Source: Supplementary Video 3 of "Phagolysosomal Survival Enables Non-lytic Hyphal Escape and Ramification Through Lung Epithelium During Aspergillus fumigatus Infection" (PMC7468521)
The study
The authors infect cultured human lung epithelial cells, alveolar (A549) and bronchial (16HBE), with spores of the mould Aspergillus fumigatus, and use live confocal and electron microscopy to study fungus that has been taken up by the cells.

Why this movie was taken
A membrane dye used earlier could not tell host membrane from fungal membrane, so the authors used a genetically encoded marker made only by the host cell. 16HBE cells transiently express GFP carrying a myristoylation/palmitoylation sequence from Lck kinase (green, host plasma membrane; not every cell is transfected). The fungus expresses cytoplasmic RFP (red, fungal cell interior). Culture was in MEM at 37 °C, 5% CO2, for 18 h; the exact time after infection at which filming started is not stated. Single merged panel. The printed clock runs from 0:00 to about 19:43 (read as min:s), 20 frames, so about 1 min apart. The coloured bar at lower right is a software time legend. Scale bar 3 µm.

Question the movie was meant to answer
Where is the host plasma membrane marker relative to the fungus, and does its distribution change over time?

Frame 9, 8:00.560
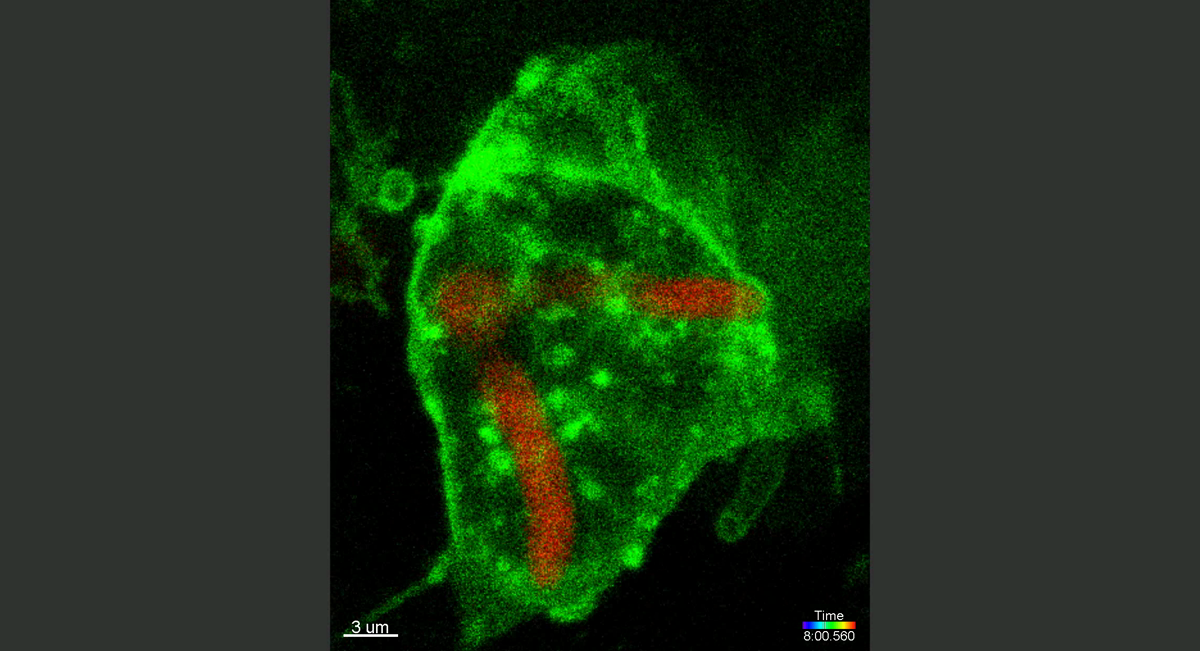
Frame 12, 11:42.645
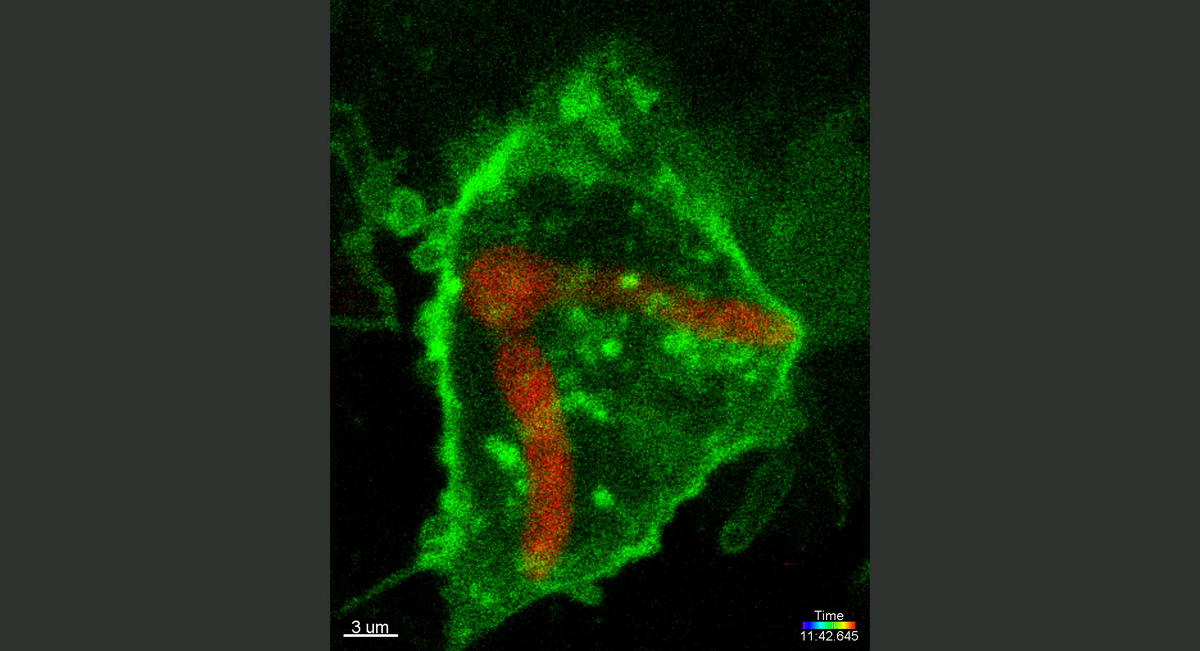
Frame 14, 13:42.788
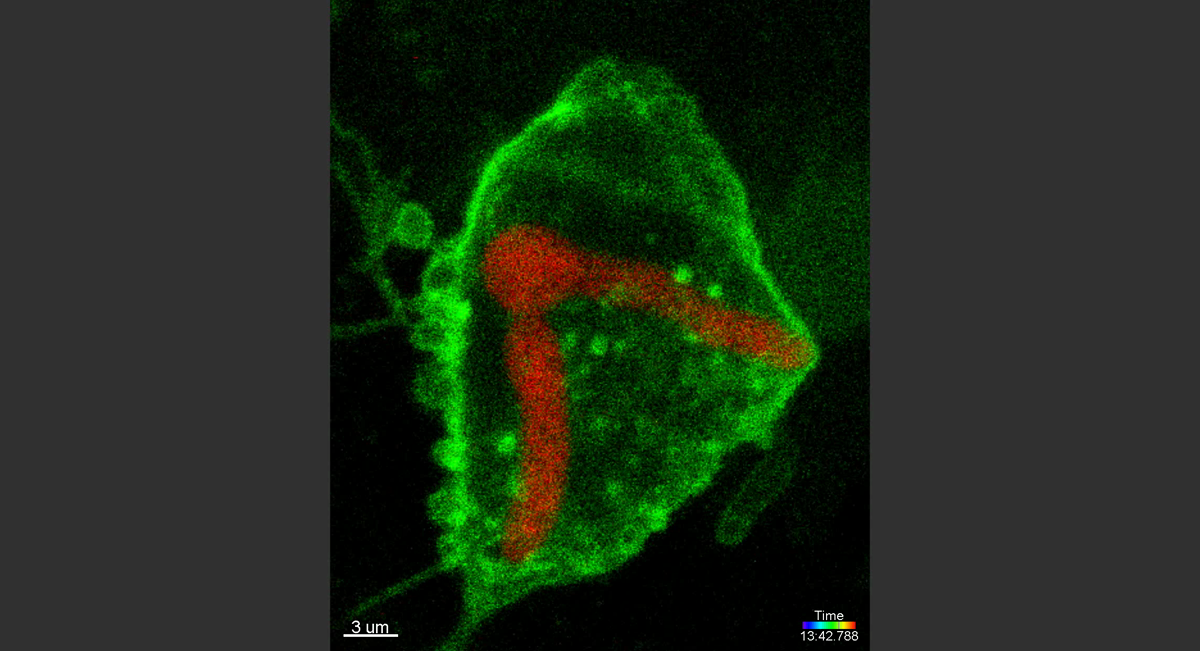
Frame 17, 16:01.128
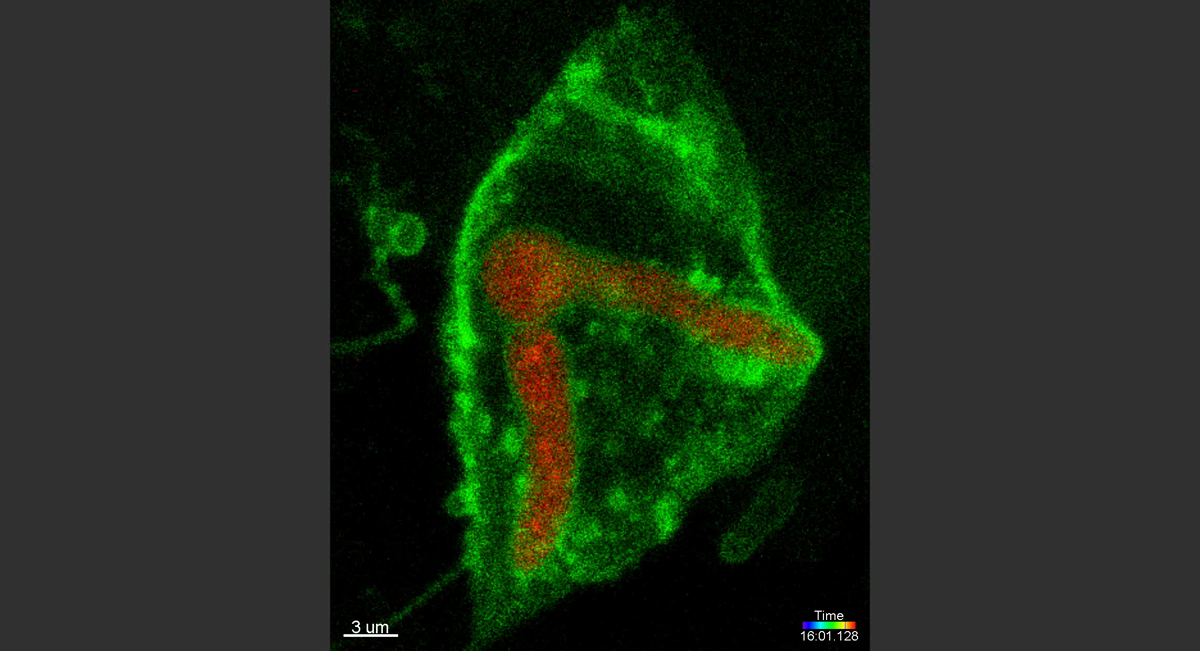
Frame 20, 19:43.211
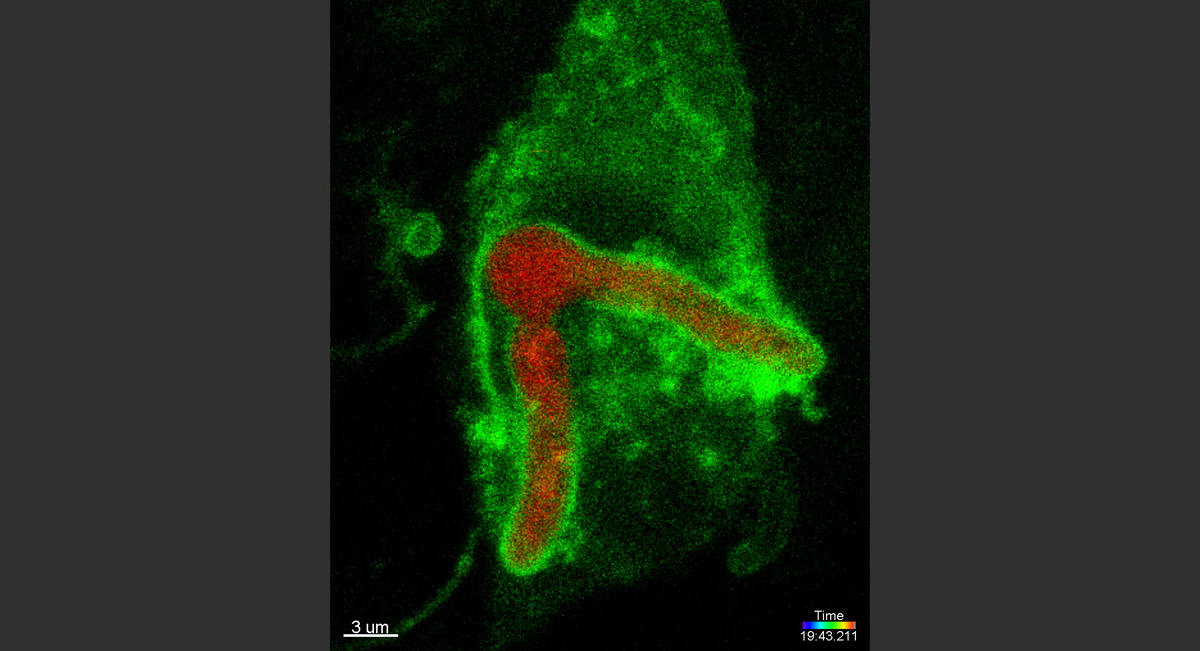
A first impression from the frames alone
A long-germinated intracellular fungus gains a host plasma-membrane-marker sheath late, along its whole length, within about 2-4 minutes. Seen: the well-sectioned conidium at 13:42 has no marker rim. A faint lining appears at 15:42-16:01. By 17:43 a clear line caps the deep tip and follows both tubes and most of the conidium, and it is stronger at 19:43. Established: only the host makes this lipid-anchored GFP, so the line is host membrane. Inference: an already engulfed germling with two ~16 µm tubes may acquire or re-acquire plasma-membrane character late, almost at once rather than as a slow front from the border. This differs from a phagosome that is marked at uptake and then loses the marker. The main rival is a focus change revealing a sheath that was already there.

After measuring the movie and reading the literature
Host membrane marker appears late around swallowed mould
In one human airway cell, a mould germling that had no visible outline of host surface-membrane marker became outlined along almost its whole length within about four minutes of printed clock time; the paper reports this event from this same cell, and the single imaging plane cannot fully prove that the membrane itself changed.

Two things are missing and limit everything below: a second focal plane and a phagosome marker in this cell. The count is one germling in one cell.

What is seen is clear. A mould germling with two tubes lies within a bronchial cell that makes a lipid-anchored green marker of its own surface membrane. In frames 13-15 its conidium and one of its tubes are sharply cut in red but have no green outline. By frames 18-20 an outline surrounds the conidium and both tubes, rising from 5-8 to about 50 on the conidium and from 7-15 to 67 on that tube. The border-directed tube is less clean, because cell edge and puncta give it some excess through much of the movie.

It is not an all-at-once change. The far part of the border tube rises first, at frames 15-16; the other tube's shaft follows at 16-17; the conidium and the rest of the border tube catch up at 18. The first step agrees with the authors' tip-first account. The early rise of the second shaft does not fit one path from the border tip, but that tube also ends near the cell margin, and a mobile lipid anchor could cross the distance in one or two frames. The clock is unreliable, so four minutes is approximate.

Is it a real gain of membrane marker? Red sections before and after match closely, and a complete sheath would have stayed mostly visible. But a sheath on one side only could vanish with a shift of 0.6 um while red stays the same, and the cell's plane or shape does change between frames 17 and 18, when the conidial rim jumps. I put a real gain at 55%, a one-sided or draped membrane at 35%, and a hidden complete sheath at 9%. Membrane fusion is a plausible cause, not a tested one.

The source paper already has the event: Figure 5G-I is this cell, the text describes tip accumulation and migration around germling and conidium, and Figure 8 draws fusion. Figure S3 shows host membrane protruding over an escaping tip. In Candida-infected macrophages an actin cuff keeps a similar anchor from refilling an open phagosome, so free spread should not be assumed. The two other movies lack this marker. What remains new is a measured order for one germling, too insecure to carry a biological claim.

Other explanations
1) One-sided sheath, or cell-surface membrane draped over the fungus, revealed by a small plane or shape change: about 35%. For: in a half-shell model, planes 0.3 um either side of the middle have identical red width and brightness but rim 26 against 134; at 0.6 um it is 3 against 138 (narrow axial blur; 47 against 79 and 26 against 76 with wide blur). The lower-right cell edge vanishes at frame 18. Conidium interior green goes 33, 58, 33 in frames 15, 16, 20, as when a cap passes through the plane. Against: a dark gap still separates the tube rim from the left cortex, the line follows both tubes, and the nucleus is still cut.

2) Complete sheath present throughout, hidden by defocus: about 9%. For: clear focus excursion in frames 7-11. Against: the model keeps 75-80% of the rim at a 0.6 um offset.

3) Marker delivered by vesicles: included in the 55%, not separable from fusion. For: puncta fall from 56 to 39 in frames 12-17. Against: they return to 54-60 in frames 18-20, possibly counting sheath fragments.

4) Bleed-through, display change or splice: about 1%. The green peak lies outside the red edge, red is steady in frames 13-20 apart from the 16-17 dip, and the one duplicate is earlier.

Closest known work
NEAREST: PMC7468521, the source paper (opened): same event, same cell. Left as new: only a measured time course and order for one germling, with an unresolved focus problem.

PMC8229978 (opened, passages): follow-up with LAMP1-GFP and CellMask on spores and germlings; no late plasma-membrane marker in the passages read.
PMC5897098 (opened, passages): Candida in macrophages; Lyn11-GFP lies on an open phagosome but an actin cuff prevents refilling after bleaching. Similar anchor, opposite behaviour; counts against assuming free spread here.
PMC8755444 (opened, passages): Candida invasion pockets in epithelial cells are plasma membrane and later gain lysosomal membrane; reverse direction.
PMC9246882 (opened, passages): Candida tunnels lined by plasma membrane, enveloped again at cell exit; relevant to draping.
PMC2796722 (opened, passages): Dictyostelium phagosomes usually lose V-ATPase shortly before exocytosis; late identity change, different marker.
Searches in checks gave no closer case.

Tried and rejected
First contour run gave no rim value, replaced by normal profiles; frame 10 segmentation failed there. First registration printed nothing, redone. Whole movie as a z-stack: not supported, since the left ring keeps its fitted radius from frame 7 and the rod persists, but plane changes are clear. Printed 18 and 102 s gaps as a time base: rejected. Labelling all at once: not supported after the segment test. Single front from the border tip: fits the first step but not the early rise of the other tube's shaft. My earlier view that matched red sections largely settle focus: withdrawn for a one-sided sheath. Puncta as a vesicle budget: not interpretable.

